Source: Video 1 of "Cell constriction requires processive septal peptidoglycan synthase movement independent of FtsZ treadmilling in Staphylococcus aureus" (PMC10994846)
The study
The authors image division proteins in live cells of the round bacterium Staphylococcus aureus, and test how movement of the tubulin homologue FtsZ (treadmilling: filaments grow at one end and shrink at the other) and cell wall synthesis relate to closure of the division septum.

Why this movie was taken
It compares two methicillin-resistant parental strains, COL and JE2, with derivatives whose native ftsZ gene carries the GTPase point mutation T111A. Four panels, left to right: COL, COL FtsZ(T111A), JE2, JE2 FtsZ(T111A). All produce EzrA–sGFP (shown in white on black), a fluorescent fusion of a direct FtsZ partner at the division site, used as a proxy for FtsZ. Cells were grown and imaged at 30 °C on an agarose pad. Each frame is a deconvolved maximum projection of three epifluorescence planes 500 nm apart, taken every 3 s for 3 min (printed clock 0 to 180 s). Scale bar 2 µm.

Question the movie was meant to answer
How does the EzrA–sGFP signal at division sites behave over time in each strain, and does it differ between the mutants and their parents?

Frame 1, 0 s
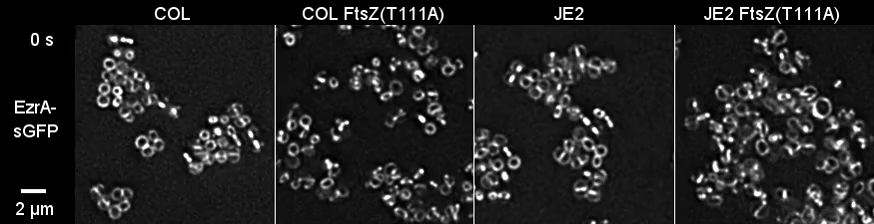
These *S. aureus* cells are at mixed stages of division, each building a septum across its middle. FtsZ polymerises under the membrane there, and EzrA, a membrane-anchored protein that binds FtsZ directly, marks the same site. The FtsZ ring recruits the enzymes that make septal peptidoglycan, and it narrows as the new wall grows inward and splits the cell in two. GTP hydrolysis lets FtsZ filaments lose subunits at one end while adding them at the other, so they treadmill around the ring. In earlier work, *S. aureus* cells whose FtsZ dynamics were blocked could not start septa but could finish those already begun (PMC12272431), so treadmilling and closure need not be tied together. T111A impairs the GTPase, so it should slow this turnover; the movie asks whether EzrA patches then move less.

All four strains have localised EzrA–sGFP to division sites. Septa facing us appear as rings and those seen edge-on as bars or paired spots. In COL, wide, thinner rings lie near small, intense ones, probably early and late septa respectively, with the protein concentrated as the perimeter shrinks. Several rings are uneven, suggesting that EzrA sits in patches. Both mutants still form rings, so T111A does not prevent assembly; JE2 FtsZ(T111A) includes one unusually wide ring, about 1.3 µm across against at most about 1 µm in the parents, perhaps from an enlarged cell. A single frame cannot show whether patches move.

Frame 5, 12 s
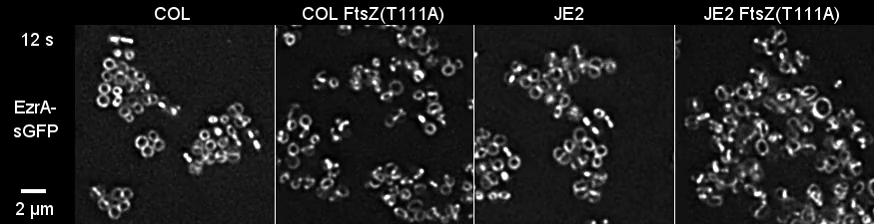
EzrA–sGFP is already redistributing faster in both parents than in both T111A mutants. The rings hold their size and place in all four strains, as expected when septum synthesis takes roughly a quarter of a cycle of about an hour (PMC4557339). Within those fixed outlines, however, EzrA brightness over the cells has changed by about 20% in COL and JE2 but by about 14% in each mutant, and part of the mutant figure is noise and fading.

The change in the parents is a move of protein within the division site. In the lowest pair of JE2 cells, EzrA along each edge-on ring shifts between its middle and its ends, and faint arcs appear around the cell periphery. In COL, the fainter cells beside the wide rings go from diffuse signal to arcs and spots and back. This is what short FtsZ filaments would do before they pack into a tight ring, carrying EzrA with them. In COL FtsZ(T111A) and JE2 FtsZ(T111A), the uneven rings and bars keep nearly the same bright places, including the wide ring in JE2 FtsZ(T111A).

At a few tens of nanometres per second, typical of treadmilling in other bacteria, a patch would have covered only part of a ring, so direction is not yet clear.

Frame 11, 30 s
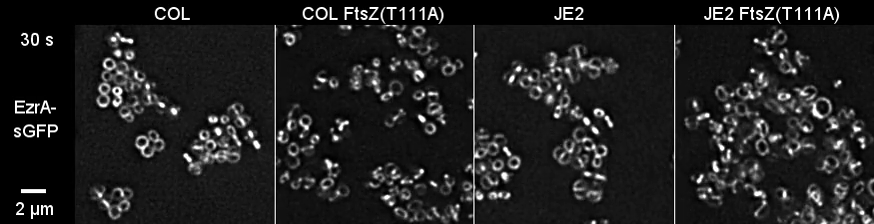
In both parents EzrA now visibly travels along division rings, while in both mutants it stays put. In one COL cell in the lowest group, whose ring is seen edge-on as a bar, the bright patch moves from mid-bar at 12 s to the end facing its neighbour at 27–30 s. That is about 0.4 µm at roughly 27 nm/s, close to the median 27–28 nm/s of treadmilling FtsZ in condensed *B. subtilis* rings (PMC8079713). In the lower JE2 cells, bars fill and empty and arcs spread to the cell periphery over the same 18 s. Directed travel at this speed fits EzrA riding on treadmilling FtsZ.

In JE2 FtsZ(T111A), the wide ring keeps its heavier deposit on the same side, a smaller ring nearby keeps one bright spot, and the curved, open strands around them keep their shape. COL FtsZ(T111A) rings, bars and spots are just as fixed. This is expected if impaired GTP hydrolysis leaves filaments that turn over slowly. A brief displacement at 21 s in JE2 FtsZ(T111A) affects neighbouring cells together and reverses, so it is a focus or stage shift. A tilted ring could have a fixed bright side, but that would not explain why a whole field of mutant septa changes less than either parent. No septum measurably narrows.

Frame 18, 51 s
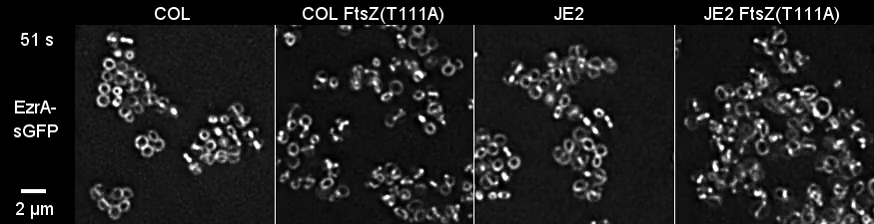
In COL, one cell near the top of the cluster moves EzrA–sGFP around a fixed central focus. The focus is probably a nearly closed septum seen face-on, and the surrounding signal may be EzrA gathering with FtsZ for the next division. A patch beside the focus at 30 s lies beyond it at 33–39 s and extends along that flank as an arc by 45–48 s. A second arc appears on the opposite flank from about 36 s. By 51 s the signal is collected on the side away from the neighbouring bar. At 3 s intervals the path is nearly continuous, at roughly 30 nm/s, so travelling patches fit better than loss at one site and growth at another. Treadmilling filaments circling the cell would give this pattern.

In the lowest COL group, the bar that had filled at one end empties by about 39 s, and arcs appear around that cell's periphery, so its EzrA is leaving the dense part of the site and spreading over nearby membrane. In JE2, lower cells also swap bright bars for peripheral arcs.

Both mutants keep their rings, bars and spots, including the wide ring in JE2 FtsZ(T111A). Parental rings keep their diameters too, but their EzrA pattern does not persist in the same way, so the mutants' steadiness now reads as slower FtsZ turnover.

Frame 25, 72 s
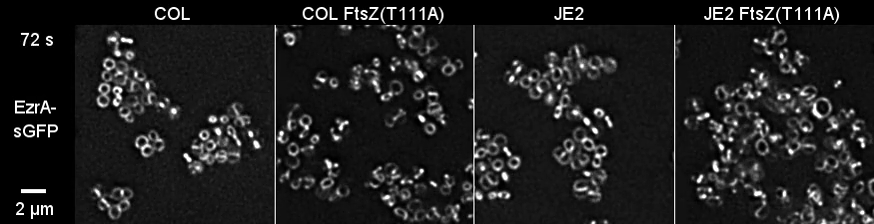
In COL, EzrA gathers again on an edge-on ring and runs along it a second time. The bar in the lowest group, dim at about 39–54 s, refills at its outer end by 60–63 s while the peripheral arcs around it fade. The patch then moves toward the neighbouring cell, about 0.25 µm from 63 to 72 s, or 25–30 nm/s. This repeats the direction and speed seen at 12–27 s. FtsZ bundles treadmilling through the division plane, with EzrA attached, would produce a directed run like this, whereas random assembly at scattered sites would not repeat the path.

The COL cell with the central focus keeps redistributing its peripheral EzrA–sGFP. The signal lies on the far flank at 51–54 s, then spreads faintly around the focus. A small spot stands out elsewhere on the periphery at 66–69 s, and at 72 s a strand extends from the focus toward the cell below. Here the links between positions are faint, and local assembly and loss could contribute. Among the fainter cells beside the wide rings, a patch also strengthens around 60–66 s and then changes shape.

The JE2 cells rearrange as quickly as COL. Both mutants retain their main rings and spots with little change inside them.

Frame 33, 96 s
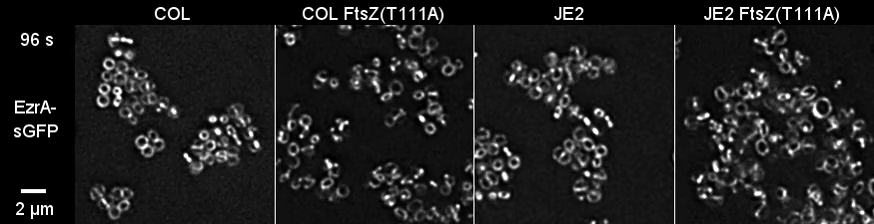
In COL, the travelling EzrA patch completes its run and disperses. On the edge-on ring in the lowest group it reaches the end next to the neighbouring cell at 84 s, having covered about 0.5 µm since 63 s at 23 nm/s. By 87 s the bar has lost about a third of its peak brightness, and arcs stand out around the cell from 90 to 96 s. EzrA therefore alternates between the division plane and the surrounding membrane in this cell, probably because its FtsZ ring has not fully condensed.

The COL cell with the central focus also keeps remodelling. The strand below the focus thins and fades by 81–84 s, a faint arc appears below and to one side by 87 s, and by 93–96 s the arc lies along that flank. If this is one structure, it has covered roughly half a micrometre in about 20 s, though a gap in brightness leaves local assembly possible. The focus is drawn out into a short bar toward its neighbour, so my reading of it as a nearly closed, face-on septum is less secure.

In JE2 FtsZ(T111A), the wide ring keeps its size and heavier side, and COL FtsZ(T111A) septa keep their bright places. The parents' patterns have changed much more over these 24 s, as slower turnover in the mutants predicts. No septum measurably narrows.

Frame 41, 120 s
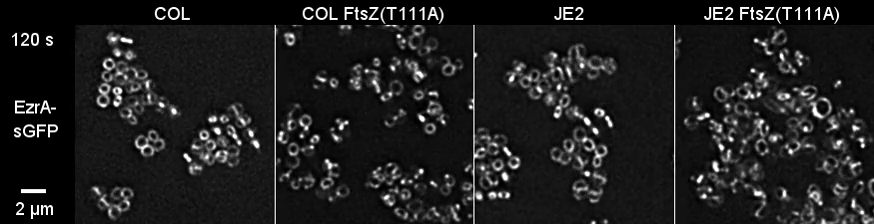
In COL, EzrA begins another cycle on the edge-on ring in the lowest group. The bar is dim and arcs lie around the cell until about 108 s, then signal gathers on the bar and by 117–120 s it is bright at the same outer end as at 60–63 s. Refilling about once a minute suggests that FtsZ bundles keep returning to this plane by a regular route, probably by treadmilling around the cell, though the part of the route on the near and far membranes is hidden by projection.

The COL cell with the central focus keeps moving its loosely organised EzrA–sGFP. The flank arc seen at 96 s is still there at 102–105 s and fades by 108–111 s. The central signal then lies as a tilted bar, a small spot stands out on the far flank at 114 s, and a compact focus with faint protein around it returns by 117–120 s. Because the bar is transient, it may be the focus overlapped by a nearby patch in the projection, so the bar at 96 s was weak evidence against a nearly closed septum.

The lower JE2 cells keep exchanging bars and arcs. In JE2 FtsZ(T111A), the wide ring persists with the same heavy side, and COL FtsZ(T111A) septa change little. After two minutes no septum has measurably narrowed in any strain.

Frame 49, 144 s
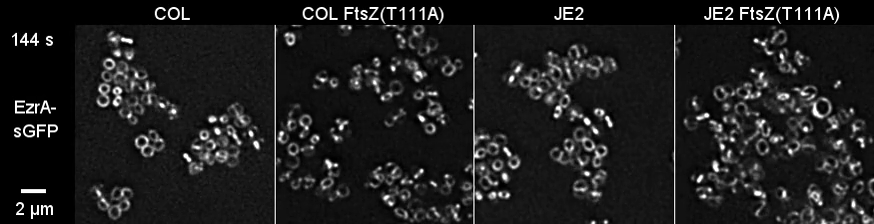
In COL, the cell with the central focus again carries EzrA–sGFP around its periphery. Signal on the flank away from the neighbouring bar at 120 s lengthens into an arc by 123–126 s, and the brightest part lies beyond the focus by 129–135 s, a shift of about 0.3–0.5 µm at roughly 30 nm/s. A second, weaker arc stays on the opposite flank until about 138 s. By 144 s a cap remains beyond the focus. This fits patches treadmilling around the cell better than an arc assembling in one place. The focus dims at 144 s while the neighbouring bar stays bright, but one frame cannot show that the septum has closed.

Lower in the same cluster, a wide, thin COL ring gathers EzrA from an arc along one side at 120 s into a strong patch where it touches a smaller ring by 123–135 s. The patch dips at 141 s and is bright again at 144 s, so it fluctuates in place, and overlap of the two rings adds to it. In the lowest group, the patch on the edge-on ring moves toward the neighbouring cell once more between about 129 and 144 s, its third run in the same direction.

Rings keep their diameters. In JE2 FtsZ(T111A), the wide ring still keeps its heavier side, and neither mutant shows comparable movement.

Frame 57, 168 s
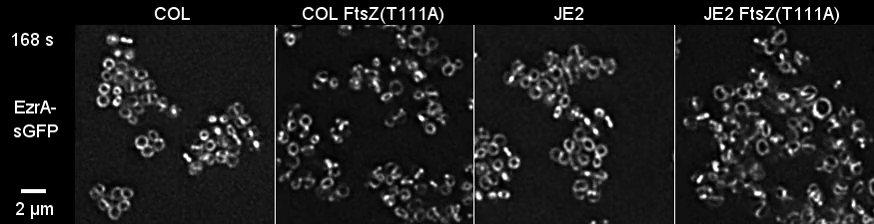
In COL, EzrA leaves the edge-on ring in the lowest group for a third time. The bar is bright at 147 s, has faded by 150 s, and arcs ring the cell through 168 s. The repetition at about one-minute intervals makes focus drift an unlikely cause, because adjacent rings do not brighten and fade with it. FtsZ bundles reaching the end of the plane and moving on over the membrane would explain it.

The COL cell with the central focus still remodels around a stable centre. The arc on its flank is clear at 147 s and gone by 153 s, leaving a compact focus in faint signal. A slanted bar crosses the centre at 159 s, and by 162–168 s signal lies on the flank away from the neighbouring bar. These positions are too faintly linked to tell travel from local assembly in this interval. The focus is bright again, so its dimming at 144 s was not septum closure.

Lower in the cluster, the bright spot where a thin ring meets a smaller one dims by about a quarter between 144 and 168 s but never disappears.

All rings that can be followed hold their diameters, including the wide JE2 FtsZ(T111A) ring, which stays heavier on the same side. Nearly three minutes show no measurable constriction. Meanwhile the parents' EzrA patterns keep shifting and the mutants' patterns barely do, so T111A slows the movement of EzrA, and by inference FtsZ, without dismantling the ring.

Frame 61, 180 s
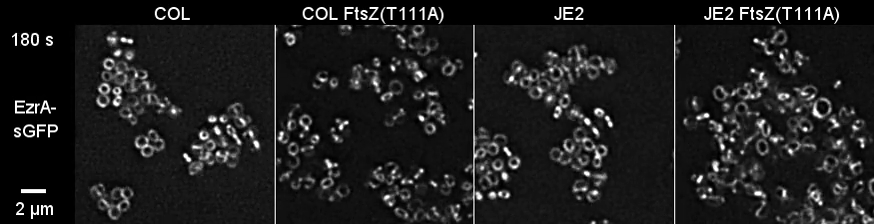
To the end, EzrA keeps moving inside parental division sites and stays nearly fixed in the mutants. Over these last 12 s the COL and JE2 patterns change by about 18%, against about 12% in each mutant. In JE2, the lower edge-on rings shift their bright parts again between 168 and 180 s. In COL, the spot where the thin ring meets its smaller neighbour brightens modestly by 174 s and persists to 180 s. It had dimmed but not gone, so this is fluctuation of a lasting patch, with overlap of the two rings adding brightness there. The COL cell with the central focus also keeps remodelling: faint signal appears beyond the focus at 177 s, and by 180 s a small peripheral spot stands out while the centre looks split or elongated.

Parental rings and the wide JE2 FtsZ(T111A) ring keep their diameters. Compared with 0 s, many mutant septa still carry EzrA in the same places, although some slow drift has accumulated, so turnover is slowed and probably not abolished. The movie therefore shows that T111A permits stable division rings while greatly reducing EzrA movement along them, as expected when FtsZ filaments hydrolyse GTP poorly and treadmill slowly. Whether slower treadmilling also slows closure cannot be read from three minutes.

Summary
FtsZ filaments assemble beneath the membrane at midcell, and EzrA binds them there, so EzrA–sGFP outlines where *S. aureus* organises its septum. GTP hydrolysis lets these filaments treadmill while peptidoglycan synthesis builds the cross-wall inward. At 0 s all four strains already have EzrA at division sites, seen as rings or, edge-on, as bars and paired spots. T111A therefore permits ring assembly. From 0 to 180 s the rings that can be followed keep their diameters, as expected if septum synthesis takes about a quarter of an hour (PMC4557339).

Inside these fixed outlines, EzrA moves in the parents. On one edge-on COL ring a patch runs about 0.4–0.5 µm along the division plane at 12–27 s and 63–84 s, and again at about 129–144 s, at roughly 15–30 nm/s. Between runs EzrA spreads into arcs over the nearby membrane, and the bar refills about once a minute. Around a central focus in another COL cell, patches sweep along both flanks at 30–51 s. JE2 cells exchange bars and arcs just as quickly. In COL FtsZ(T111A) and JE2 FtsZ(T111A), bright places mostly stay where they are; the wide JE2 FtsZ(T111A) ring keeps the same heavy side throughout.

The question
EzrA–sGFP stays at division sites in all four strains, but its behaviour there differs between mutants and parents. In COL and JE2 it redistributes within seconds and often travels along the ring, mostly at about 15–45 nm/s. In both T111A mutants it is close to static. Comparing images 15 s apart with images 3 s apart, the parental patterns lose four to five times more similarity than the mutant patterns (about 0.044 and 0.057 in COL and JE2, against 0.009 and 0.011). Oblique tracks appear in about 20 of 46 automatically picked parental rings and 3 of 27 mutant rings. Fields scarcely drift and noise is similar, so the difference is biological. The same comparison gives a smaller loss in COL cells treated with PC190723, an inhibitor of FtsZ GTPase, than in untreated COL in another movie of this study. The simplest reading is that T111A slows FtsZ treadmilling. EzrA is a proxy, however; the speeds are approximate because rings are tilted and projected; and slow drift remains in the mutants. Three minutes cannot show whether septum closure changes.

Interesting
First, EzrA in one COL cell alternates about once a minute between an edge-on ring and arcs over the neighbouring membrane. FtsZ bundles may treadmill out of an uncondensed division plane and return by a regular route, but projection hides part of the path. Confidence is moderate. Three-dimensional imaging of such cells, with and without PC190723, would test it.

Second, faint structures change more than bright ones in every strain, yet parental bright rings still change more than mutant bright rings. Division may pass from a mobile assembly stage to a denser one in which filaments still treadmill but hide one another; the brightest spots are also saturated in this display. Confidence is moderate. Single-molecule tracking, sorted by septum stage, would test it.

Third, JE2 FtsZ(T111A) includes a ring about 1.3 µm wide, with curved, open strands nearby. Slow FtsZ turnover might delay the start of division, enlarging cells, or hinder ring condensation. Confidence is low, since this is one ring and tilted neighbours can resemble open strands. Cell and ring sizes across many membrane-stained cells, with the wild-type allele restored as a control, would test it.

